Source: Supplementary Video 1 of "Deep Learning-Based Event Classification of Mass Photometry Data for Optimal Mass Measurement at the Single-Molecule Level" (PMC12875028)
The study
Mass photometry weighs single unlabelled molecules from the small reflectivity change made when they bind to or leave a glass coverslip in solution. The authors train a 3D convolutional network on simulated events to classify landing events by their behaviour in space and time.

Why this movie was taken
It shows examples from purified heat shock protein 27 (HSP27, HspB1, "bird"), which forms oligomers of many sizes; there are no cells. Two grids of small square thumbnails are labelled "Suboptimal Events" (left, pink border) and "Optimal Events" (right, grey border); the labels presumably follow the network's scores. Each thumbnail should be one detected event, centred in space and time. Grey level is ratiometric contrast: frames averaged after a time point divided by those averaged before it, so static background cancels. The network's inputs are 17 × 17 pixels by 40 frames, normally with 40 ms averaging. Playback speed is not stated; no clock or scale bar.

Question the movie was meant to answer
How do events in the two groups look and change over time, and do they differ?

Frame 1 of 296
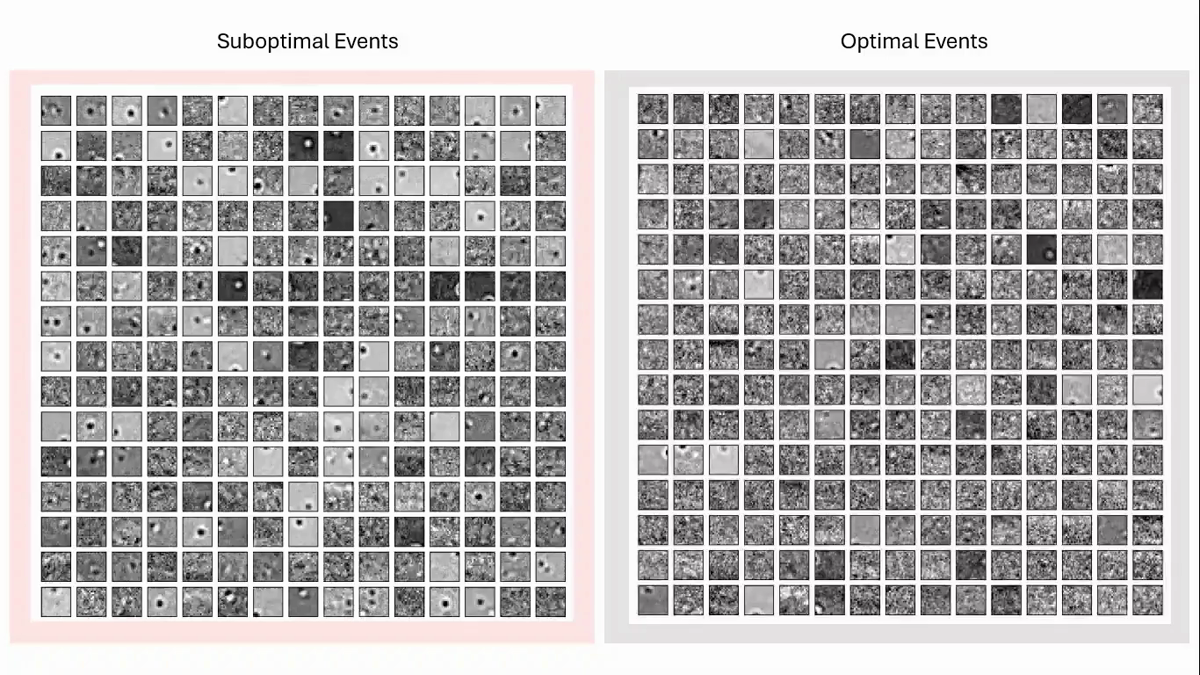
Purified HSP27, a small heat shock protein, is being weighed one particle at a time. In other work, its roughly 23 kDa subunits pair into dimers and exchange among oligomers of many sizes, and this plasticity is linked to its ATP-independent holding of unfolding proteins. When an oligomer sticks to the glass, its scattered light interferes with the reflection, and the contrast scales with mass. A single, lasting, isolated landing should therefore give a reliable weight; crowding, drifting, brief contact or departure would distort it. The test is whether event behaviour separates good weighings from bad.

At the start, most glass sites in the optimal group show no molecule arriving at their centre: they hold speckle, probably mostly shot noise, as expected before a landing. A few have neighbours near the edge, so being optimal does not require an empty surround. Many suboptimal sites are already active, with dark, ringed spots consistent with newly bound particles, sometimes two together or off-centre, and bright spots that probably mark mass leaving or moving away. The smooth tiles probably reflect scaling to a strong signal, so darkness cannot be compared as mass between thumbnails. Nothing yet shows how long any particle stays.

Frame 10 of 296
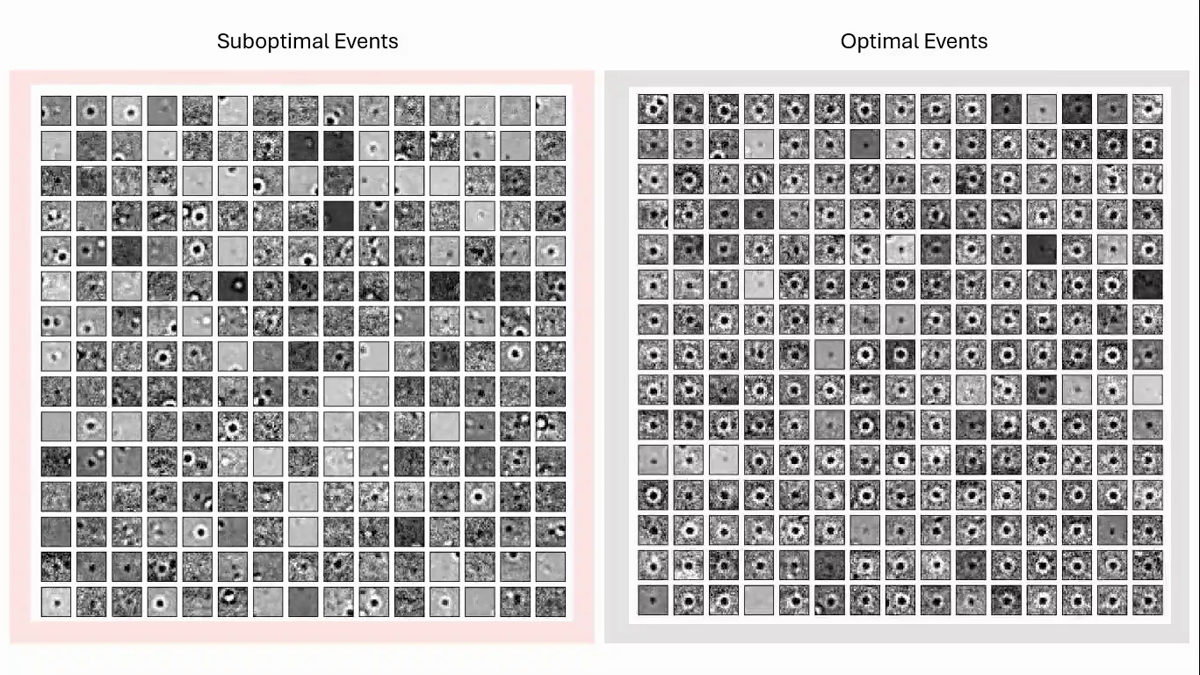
Single HSP27 particles are now binding at the centres of nearly all the optimal sites. The centres are speckle through about frame 5, show a small dark spot by frame 7, and hold a strong, ringed spot by frames 9–10. The molecules did not land together: each clip is presumably aligned to its own event. Nor does the gradual darkening mean slow adsorption or oligomer growth. A particle that sticks abruptly and stays put would give this ramp as the "after" average fills with its signal, and the ring is the optical pattern of one tiny scatterer. Several smooth optimal tiles gain only a faint central spot, which fits the scaling suggested earlier.

The suboptimal sites share no such rise. Some gain a clear central spot, but others keep earlier ones, hold off-centre or paired spots, or show no clear landing. Crowding, movement or brief contact probably contribute. Whether the optimal particles stay bound is not yet shown.

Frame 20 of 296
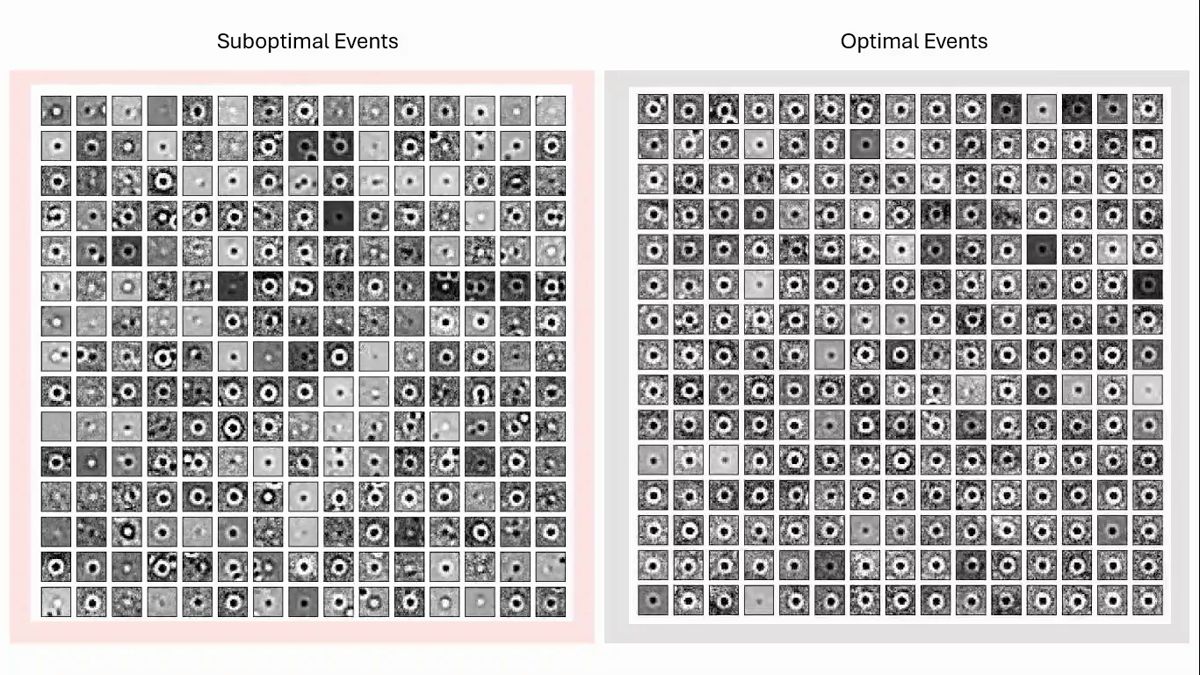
The HSP27 particles at the optimal sites are staying where they landed. The smooth sites show this best, because their spots stay within the display range: they deepen until about frame 17 and are just starting to weaken by 20, as expected while the "after" average keeps filling with one bound particle. Most speckled sites reach the darkest level shown by frames 12–15, so their levelling off is partly a display limit rather than a binding plateau. The spots move by no more than about 4% of a thumbnail's width. Binding beyond the averaging window is not shown. A few optimal sites have disturbed surroundings.

Many suboptimal sites also develop centred, ringed dark spots, some as clean as the optimal ones, so arrival alone does not separate the groups. About a quarter hold bright centres instead; in other mass photometry work landing gives negative contrast and leaving gives positive contrast (PMC9650645). Roughly ten of these held a dark central spot at frame 1, so those particles probably landed and then left within the clip, in a few cases with a new dark spot appearing beside the bright one, as a short hop would give. Others show overlapping neighbours, which distort the weight.

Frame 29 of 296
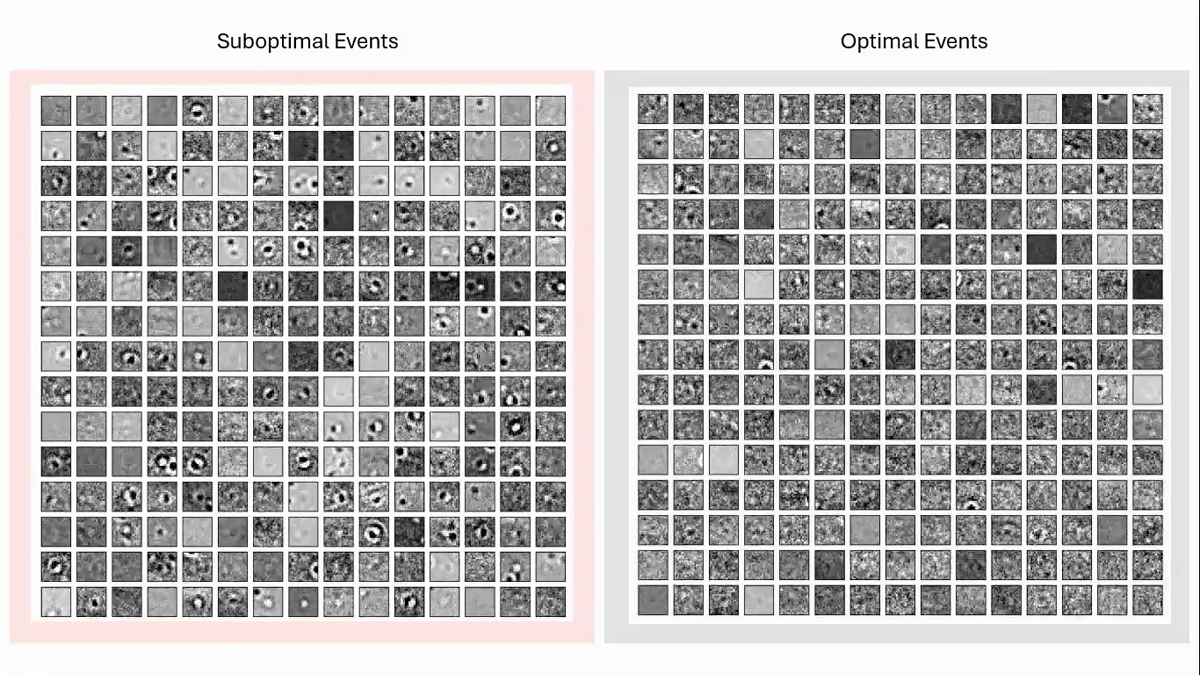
The HSP27 particles at the optimal sites are probably still on the glass, even though their signal disappears. Their spots stay strong through frame 23, drop steeply at 24–25 and are lost in speckle by 26. A particle that stays put does this: once it sits in the "before" average as well as the "after" one, it cancels like the static background. Departure should instead turn the centre bright, and almost no optimal centre does. Binding beyond the clip remains untested. Partial ringed spots at some edges are probably neighbours, landing too far away to spoil the weighing.

The suboptimal sites fade over a longer stretch: their dark centres thin out from about frame 22, more than half are gone by 26 and few remain at 29. More telling is what replaces them. About forty suboptimal centres are bright at frame 29, against about three optimal ones, and others leave broken or lopsided rings, dark-bright pairs and off-centre spots. Bright centres after a dark spot fit particles leaving; the pairs fit shifts on the glass or overlapping neighbours. So a clean-looking peak can hide a messy exit, which may explain some low scores.

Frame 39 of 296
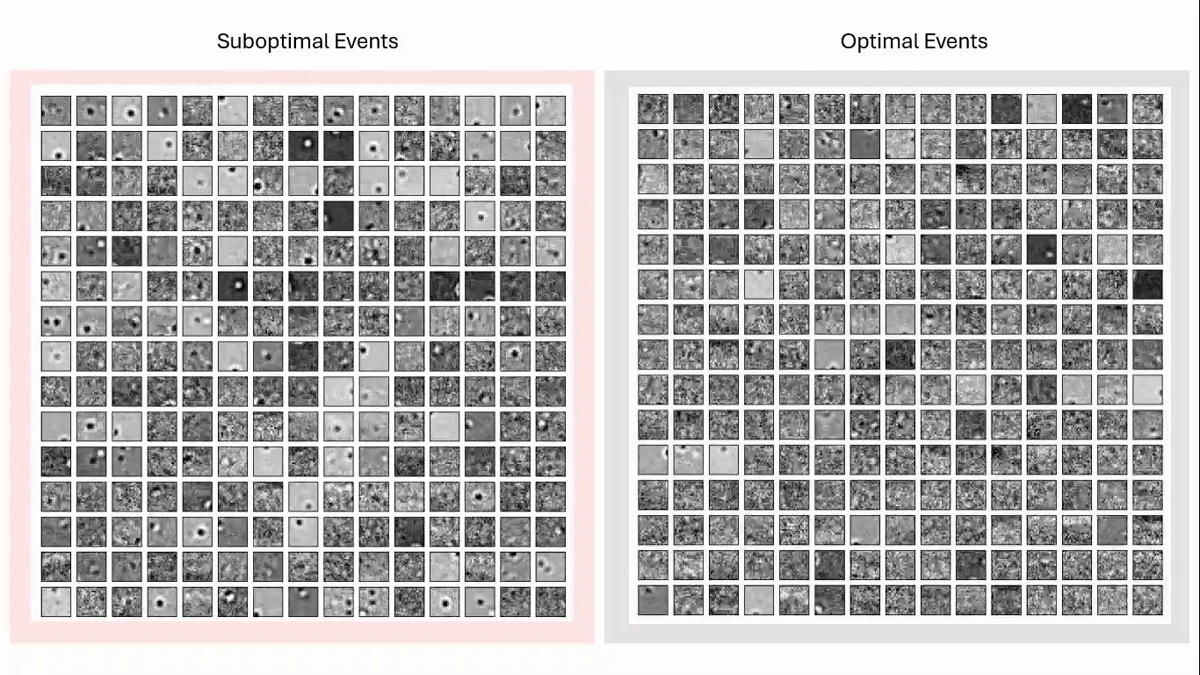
HSP27 particles go on changing at the suboptimal sites until about frame 35. Some dark-bright pairs strengthen, as a small displacement would give; some leftovers fade; and new dark spots arrive off-centre. Optimal centres meanwhile stay in speckle, with almost no bright reversal, and a few gain a neighbour's dark spot at the edge.

Then the clips most likely restart. Nearly every suboptimal site changes at once at frame 36, and nearly every optimal site at 37, even distant neighbours' partial rings vanishing together, which independent molecules would not do. The same pale and dark thumbnails remain in place, so these are probably the same events replayed.

At the restart, optimal centres are again mostly speckle, as before landing. Many smooth suboptimal sites instead already hold strong, centred dark spots absent at the clips' end. Those signals occur early, so poor centring in time or a second event, such as departure, may explain some low scores. The scaling idea gains support: dark thumbnails carry intense bright spots, probably departing or displaced particles, while pale ones carry intense dark spots, some from edge neighbours at optimal sites.

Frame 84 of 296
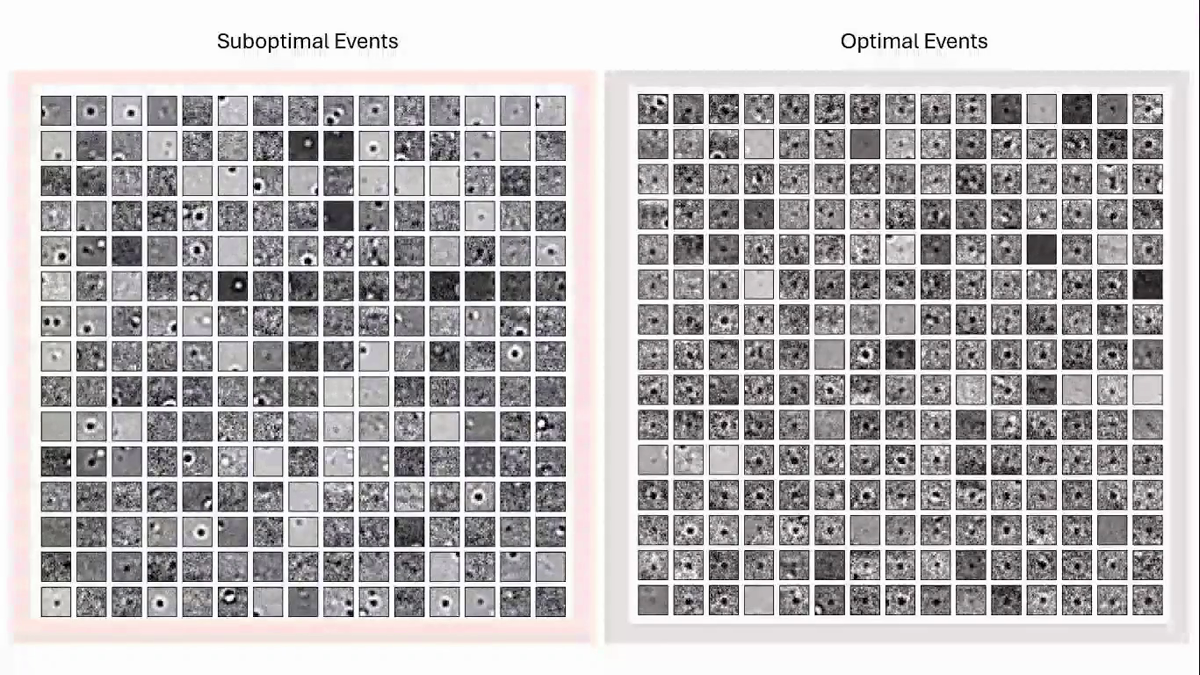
No new HSP27 molecules are being weighed: the same recorded landings have replayed in full and begun again, which confirms the restart inferred in the last note. Optimal centres darken by frame 47, hold ringed spots at 54–61, return to speckle by 69, and darken again by 84, with the same distinctive thumbnails in place. The repeat therefore adds no independent evidence and does not show particles binding, leaving and rebinding.

It does sharpen the comparison. Because the two groups restarted within a frame of each other, they now rise and fade almost together, half-dark at about 47 and 49 and half-lost at about 65 and 64. The suboptimal particles as a group are therefore not landing late; the first pass simply showed them from an earlier point in their clips. At their peak, nearly all optimal particles give one centred, ringed spot, even faintly in smooth thumbnails, whereas suboptimal sites mix centred landings with bright, paired or displaced ones and keep broken rings at frame 69. By frame 84 a few optimal spots already stand well above their own speckle while others barely do. These may be heavier oligomers, though slightly earlier clip alignment would look similar.

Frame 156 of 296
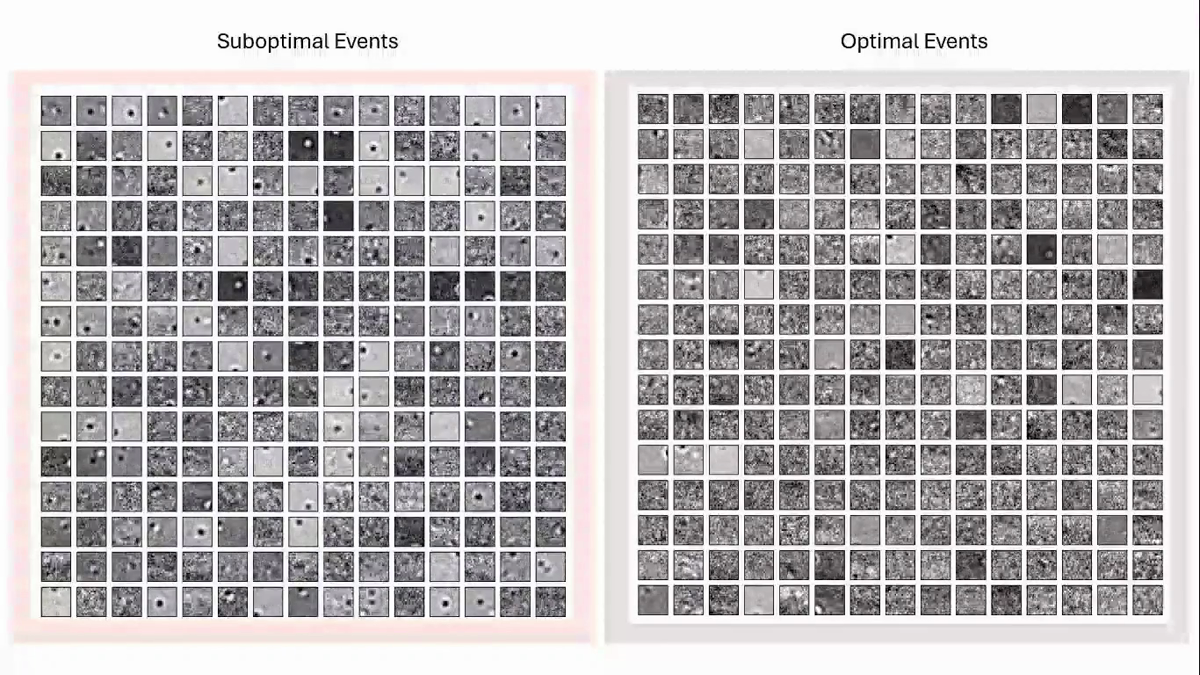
The HSP27 particles undergo no new change here: the same landings keep replaying, and the present state has optimal centres back in speckle and dark spots in many smooth suboptimal tiles, as just after the earlier restarts. Unchanged sites after further replays say nothing about surface crowding or oligomer exchange.

The suboptimal group looks late in this pass, but the particles are not. Optimal spots are half-dark at frame 124 and half-lost at 142; suboptimal ones at 129 and 144. The optimal clips, however, restarted four frames earlier, at 114 against 118. Counted from each group's own restart, landing signals appear after 10 and 11 frames, and the suboptimal signal fades slightly sooner, after 26 frames against 28. A common late landing therefore cannot explain the low scores. The bright centres, pairs and broken rings still point to departure, movement or neighbours.

Some optimal sites show their spot early, at 123, and some keep a trace at 142, but the two sets overlap little more than chance would give. Neither heavier oligomers nor clip alignment is favoured by this timing.

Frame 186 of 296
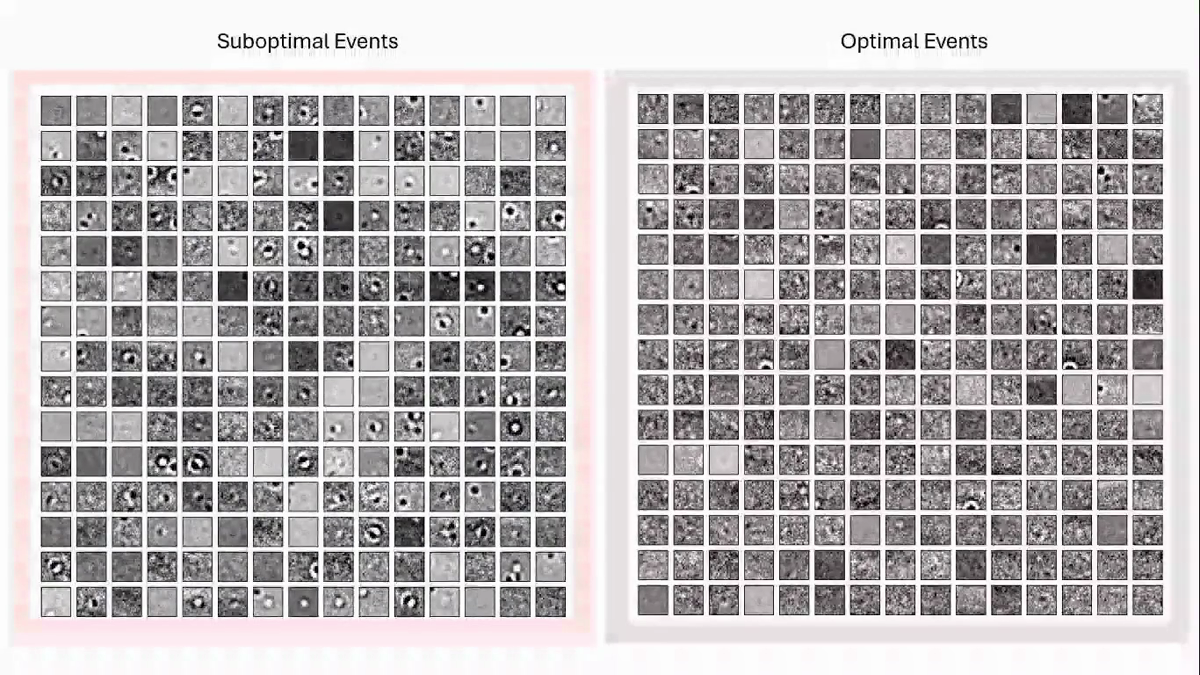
The HSP27 particles go through no new binding. The same recorded landings replay once more, so this pass adds no independent molecules. Optimal centres show a first dark spot at about frame 161, a strong ring from 166 to 177, half their contrast lost at 179 and speckle by 181. In the smooth tiles this rise and fall is close to symmetric, which is what one abrupt landing followed by stationary binding should give as it passes from the "after" average into the "before" one. Brief contact would instead leave a bright reversal, and optimal centres show no more bright spots at 186 than their speckle did before landing.

Brief contact is what several suboptimal tiles do show. Of about two dozen with a dark central spot soon after the restart, more than half turn bright at the same place, most clearly at 170–180, and are nearly blank by 186. Those particles probably landed and then left within the clip. In a few, a dark spot lies beside the bright one, more like a short hop than full release, and a few simply fade, as a particle that stayed would. The suboptimal group therefore mixes departures, hops, overlaps and badly timed landings.

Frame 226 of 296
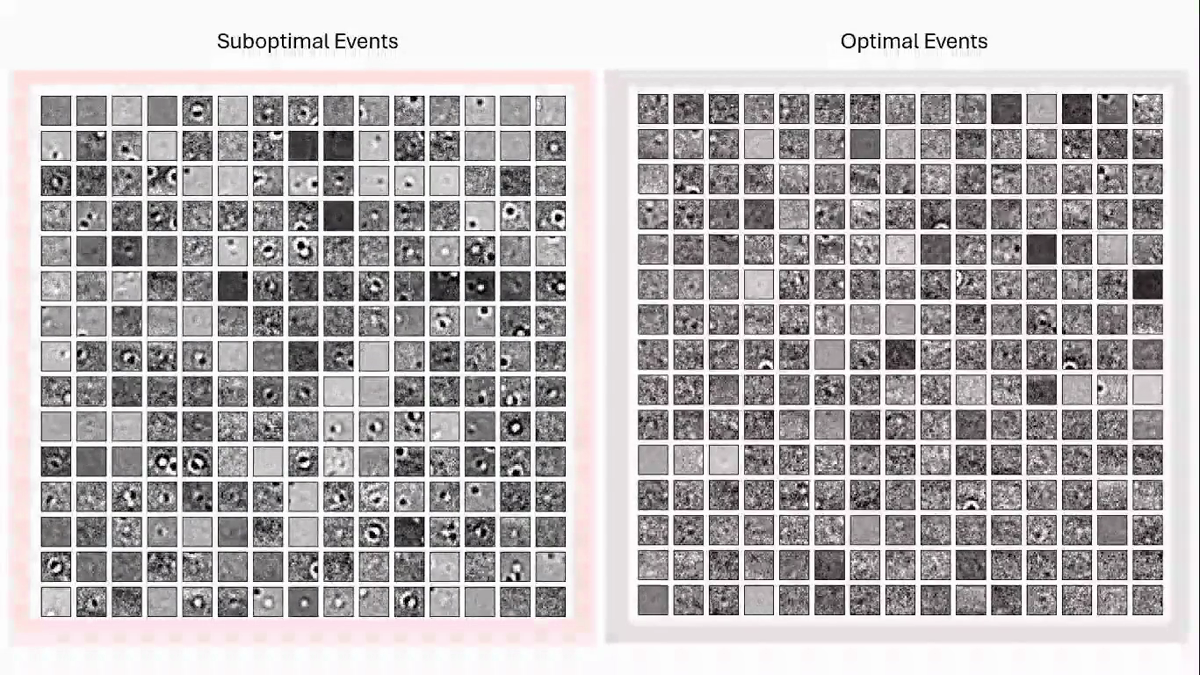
The HSP27 particles show no new binding. The same landings replay once more and end almost as before: optimal centres have mostly returned to speckle, while suboptimal sites keep the same broken rings, off-centre spots and bright centres. This pass therefore adds no molecules and tells us nothing about oligomer exchange.

It again shows that the suboptimal lag is a playback offset. The optimal sites restart at frame 191, with edge neighbours back in the pale tiles, while the suboptimal sites hold their final state until 195. The two groups are then half-dark at 201 and 206, which is 10 and 11 frames after their own restarts.

Comparisons within each group are safer. Nearly all optimal particles peak together as single centred rings at about 204–217 and are mostly lost by 219–221, as stationary landings aligned on arrival should. The suboptimal group is less uniform: some sites already hold dark spots at 199, most strengthen by about 211, and their dark spots fade over a wider range, often a few frames sooner after the restart. Earlier landing, weaker scattering or a shorter stay could each cause that, alongside neighbours, movement and departure.

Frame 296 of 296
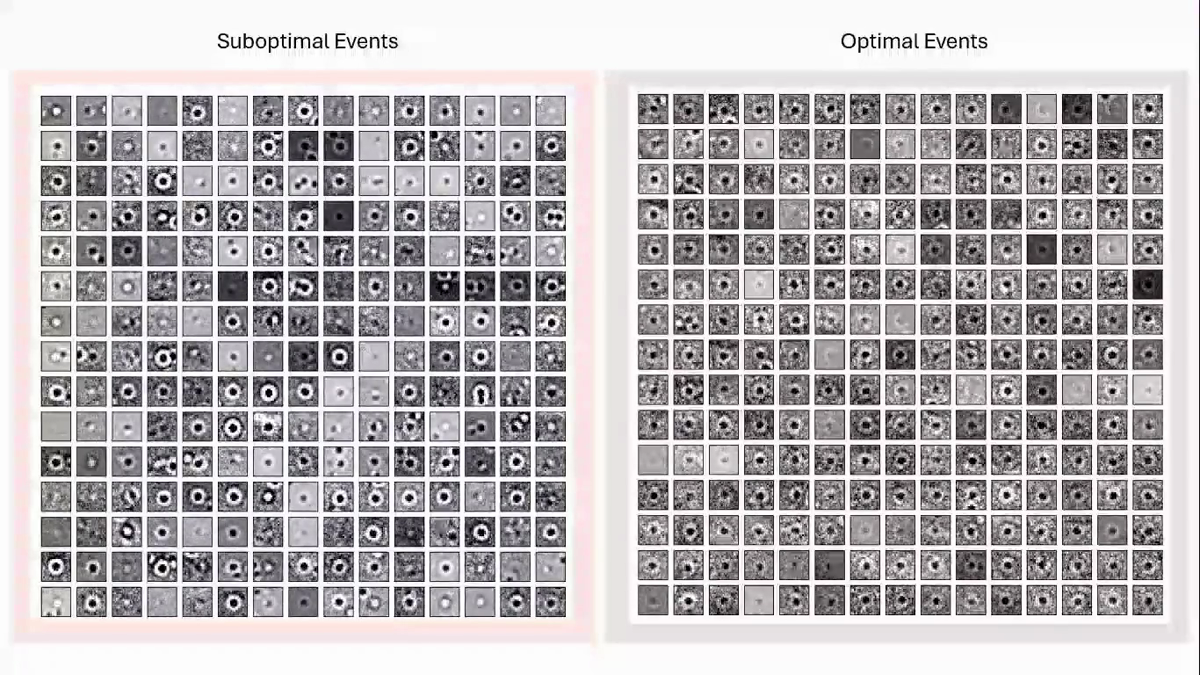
The same HSP27 landings are replaying, so no new molecules are weighed, and the movie ends partway through the fade. Optimal centres are just leaving speckle at frame 277, ringed by 282, strongest to about 294, and weaker but mostly still dark at 296, as expected when a bound particle begins to enter the "before" average.

Nothing here suggests that the optimal particles move. The lopsided, crescent-like remnants in a few smooth optimal tiles at 296 differ from replay to replay of the same event, so they are probably compression residue rather than drift or sliding.

Many suboptimal spots are still strong at 296, but these particles are not bound for longer: their clips restarted at 272, against 268 for the optimal ones, so they are being seen four frames earlier in the same sequence. Overall, optimal particles share one centred, synchronous rise and fall. Suboptimal ones land at a similar median time but vary around it, and differ in position, polarity and neighbours; about a quarter are bright at their peak, probably departures. How the oligomers differ in mass remains unmeasured.

